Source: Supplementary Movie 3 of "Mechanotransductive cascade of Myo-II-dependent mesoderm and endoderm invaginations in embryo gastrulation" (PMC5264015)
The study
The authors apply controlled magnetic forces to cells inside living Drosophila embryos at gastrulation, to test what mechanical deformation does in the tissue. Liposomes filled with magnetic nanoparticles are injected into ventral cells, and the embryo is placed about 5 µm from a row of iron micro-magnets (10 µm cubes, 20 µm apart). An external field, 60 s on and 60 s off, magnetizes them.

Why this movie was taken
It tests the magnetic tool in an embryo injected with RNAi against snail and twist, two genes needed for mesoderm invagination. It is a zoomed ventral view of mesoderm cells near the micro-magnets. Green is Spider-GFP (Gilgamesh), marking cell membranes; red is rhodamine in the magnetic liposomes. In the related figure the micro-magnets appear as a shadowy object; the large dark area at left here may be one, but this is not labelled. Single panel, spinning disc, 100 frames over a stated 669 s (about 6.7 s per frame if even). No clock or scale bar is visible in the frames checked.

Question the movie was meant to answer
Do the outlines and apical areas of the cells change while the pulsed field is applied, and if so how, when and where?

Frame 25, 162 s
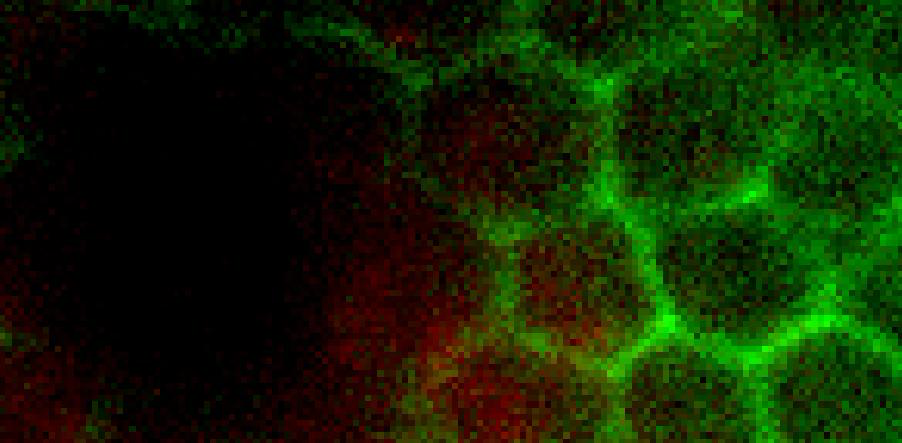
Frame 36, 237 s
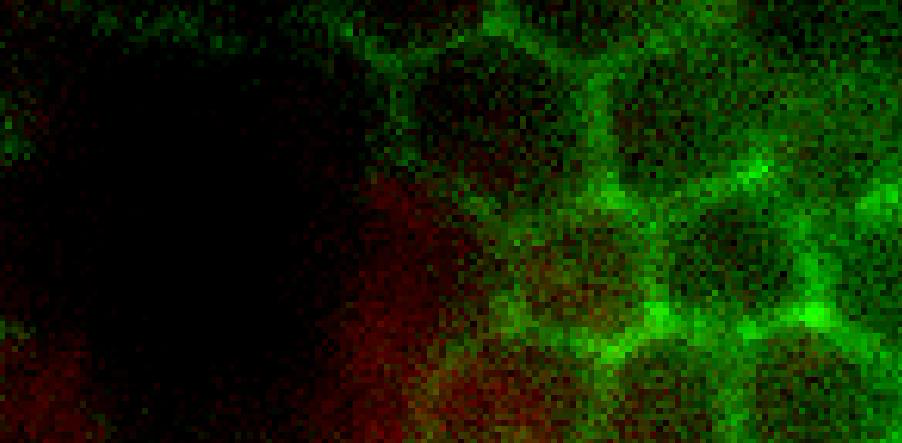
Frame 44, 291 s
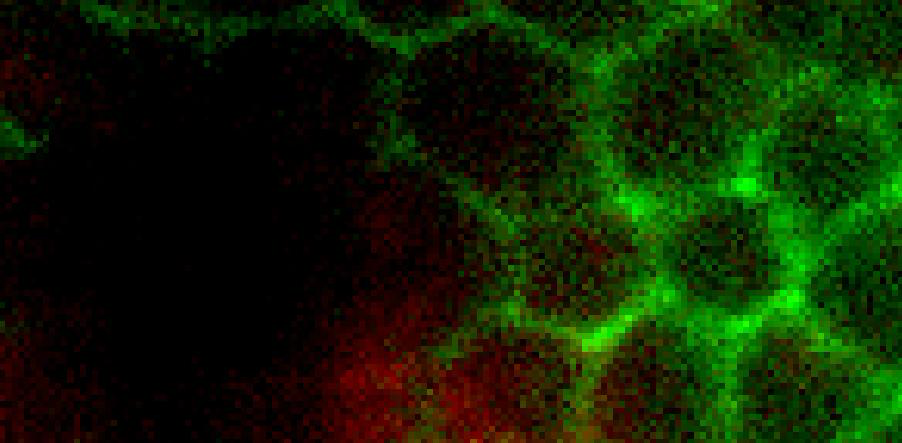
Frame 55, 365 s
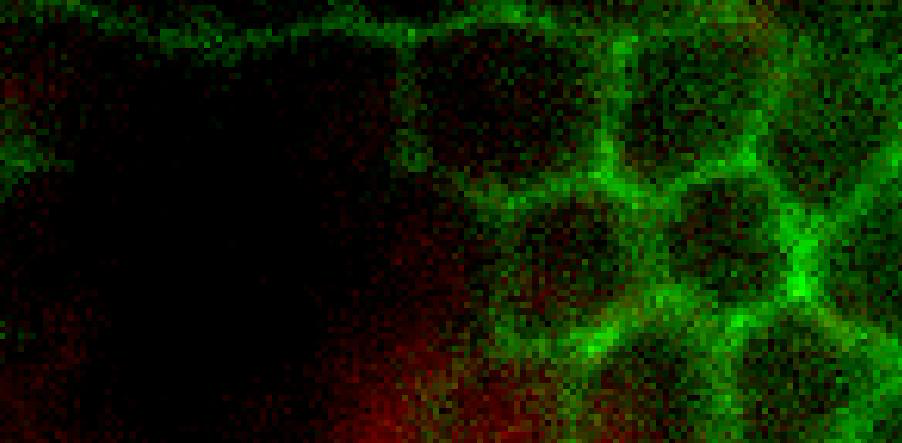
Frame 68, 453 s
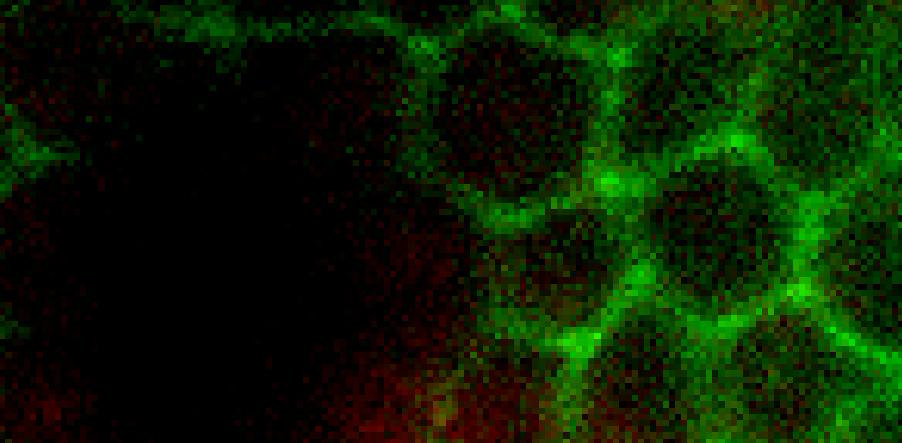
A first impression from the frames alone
One weakly loaded cell shrinks, expands and shrinks again over minutes, beyond the range of the unstimulated control. Seen: the apex is broad at 162 s, small at 264-291 s, large and round by 439-453 s, and small again by 568 s. My earlier measurement puts the swing at about 54% of area, against a maximum of 38% in the single control embryo. Known: without Snail and Twist, stabilised apical constriction should fail, and Snail loss largely removes myosin pulses. Inference: a 200-300 s reversible cycle is too slow for simple following of a 120 s field cycle. It could be residual contractility, a soft cell squeezed and released by its neighbours, or delayed viscoelastic relaxation. This is one cell in one embryo.

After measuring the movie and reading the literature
One cell slowly shrinks, swells, shrinks
In a fly embryo lacking the genes for tissue folding, 1 of 3 measurable cells near a pulsed micro-magnet slowly shrank, swelled by two thirds and shrank again, more reversibly than any cell tracked in two embryos without magnets, but focus changes and the lack of a repeat leave the cause open.

Three limits come first. This is one cell of three measurable cells, with about one cycle. No depth, myosin or field record exists to test its cause. And a swing this large did not repeat in the one other stimulated embryo of this genotype (0 of 1).

The swing itself is there. The cell's outline falls from about 2430 to 1700 units between 162 and 318 s, swells to 2790 by 446 s, and is back near 1670 at 568 s, where it stays. Two segmentations agree to about 1%. Its reversible excursion is about half its mean area, against 0.27-0.30 and 0.19 in two neighbours. The largest excursion is 0.21 in the unstimulated sna twi embryo and 0.25 in an unstimulated sna embryo. Plain area range does not separate it from the worst control track.

In the other stimulated embryo, 1 of 85 cells passes 0.3 while the magnet shadow is present, and 2 of 173 after it has gone. Movies 7 and 8 are the same embryo.

Following the field directly is unlikely: the amplitude is 1.7% at 120 s and 18-20% near 300 s, and the cell shows little rhodamine in this plane.

Focus is the main danger. Area follows membrane contrast (r=0.60). Contrast in three cells explains 65% of the variance and leaves an excursion no larger than the control maximum, and the control embryo had steadier contrast. Against a pure focus effect, epochs with equal contrast in the neighbour differ by 59% in area, early and late epochs with equal contrast in the cell differ by a third, and a visible focus step moved the area by only 5%.

Squeezing by neighbours is only partly borne out. While the cell swells, the upper neighbour shrinks in step (r=-0.85), but during the second shrinkage all measured neighbours shrink too, and over the whole movie no coupling is significant.

I lean to a compliant cell moved by its surroundings and exaggerated by focus (37%), over focus or curvature alone (30%), residual contractility (20%) or a delayed field response (11%). The cause is inferred, not seen.

The paper captions this movie as pulsation near the magnets, reports a 138 s period and plots a large swing in one cell. Supplementary Fig. 6 adds no area trace for this genotype. Reversible pulses are known in Twist-depleted cells. What is left is a slower cycle in one weakly loaded cell: a caution, not a discovery.

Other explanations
1) Focal plane or apex curvature makes most of the trace, 30%. For: contrast correlation and the residual at control level; C's peak is in the sharpest epoch, and the second fall comes with loss of contrast in C, A and N; neighbours shrink with it then. Against: matched-contrast comparisons above; C stays small once contrast returns (frames 93-100); area and contrast also correlate in control cells (median r 0.52) without large swings. 
2) Residual or mechanically triggered contractility, 20%. For: RNAi rather than null; twist RNAi cells make reversible unratcheted pulses (PMC4445457); no consistent neighbour coupling. Against: quiet sna twi control; known periods of 85 s and 126 s are shorter; the paper reports no apical myosin accumulation in stimulated sna twi embryos. Untested here. 
3) Direct or delayed response to the 60 s on/60 s off field, 11%. For: closeness to the magnet and the caption. Against: 1.7% at 120 s, little visible rhodamine; deeper liposomes and unlogged field times keep it open. 
4) Tracking or duplicated frames, 2%: no repeats or cuts, two segmentations agree.

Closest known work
PMC5264015 (source, opened): same experiment and reversible swings near magnets; it reports a period of 138 s and credits the field. PMC4445457 (passages opened): Twist-depleted cells show unratcheted pulses that constrict then re-expand, average period 85 s before constriction; reversible like C, but faster, active, and with Snail present. PMC8284804, PMC7403717 (abstract openings only): coupled constriction and ratcheting. Left as new: only the slowness and low visible loading in one cell. Four searches found no paper on area cycles slower than an applied drive in this mutant.

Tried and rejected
First control segmentations broke or oversegmented and were discarded (a check gave no output); control figures come from coarser markers. Area trading with neighbours as the general cause: rejected for the whole movie, kept only as a description of the growth phase. Total-area conservation could not be tested because U and edge cells segment badly. Matching Fig. 2b's arrowed cell to C failed. Movie 8 dropped as a repeat (same embryo as Movie 7). The reader's 54% versus 38% could not be reproduced as such, since the measure was not stated; plain range does not separate C from the worst control track, reversible excursion does.

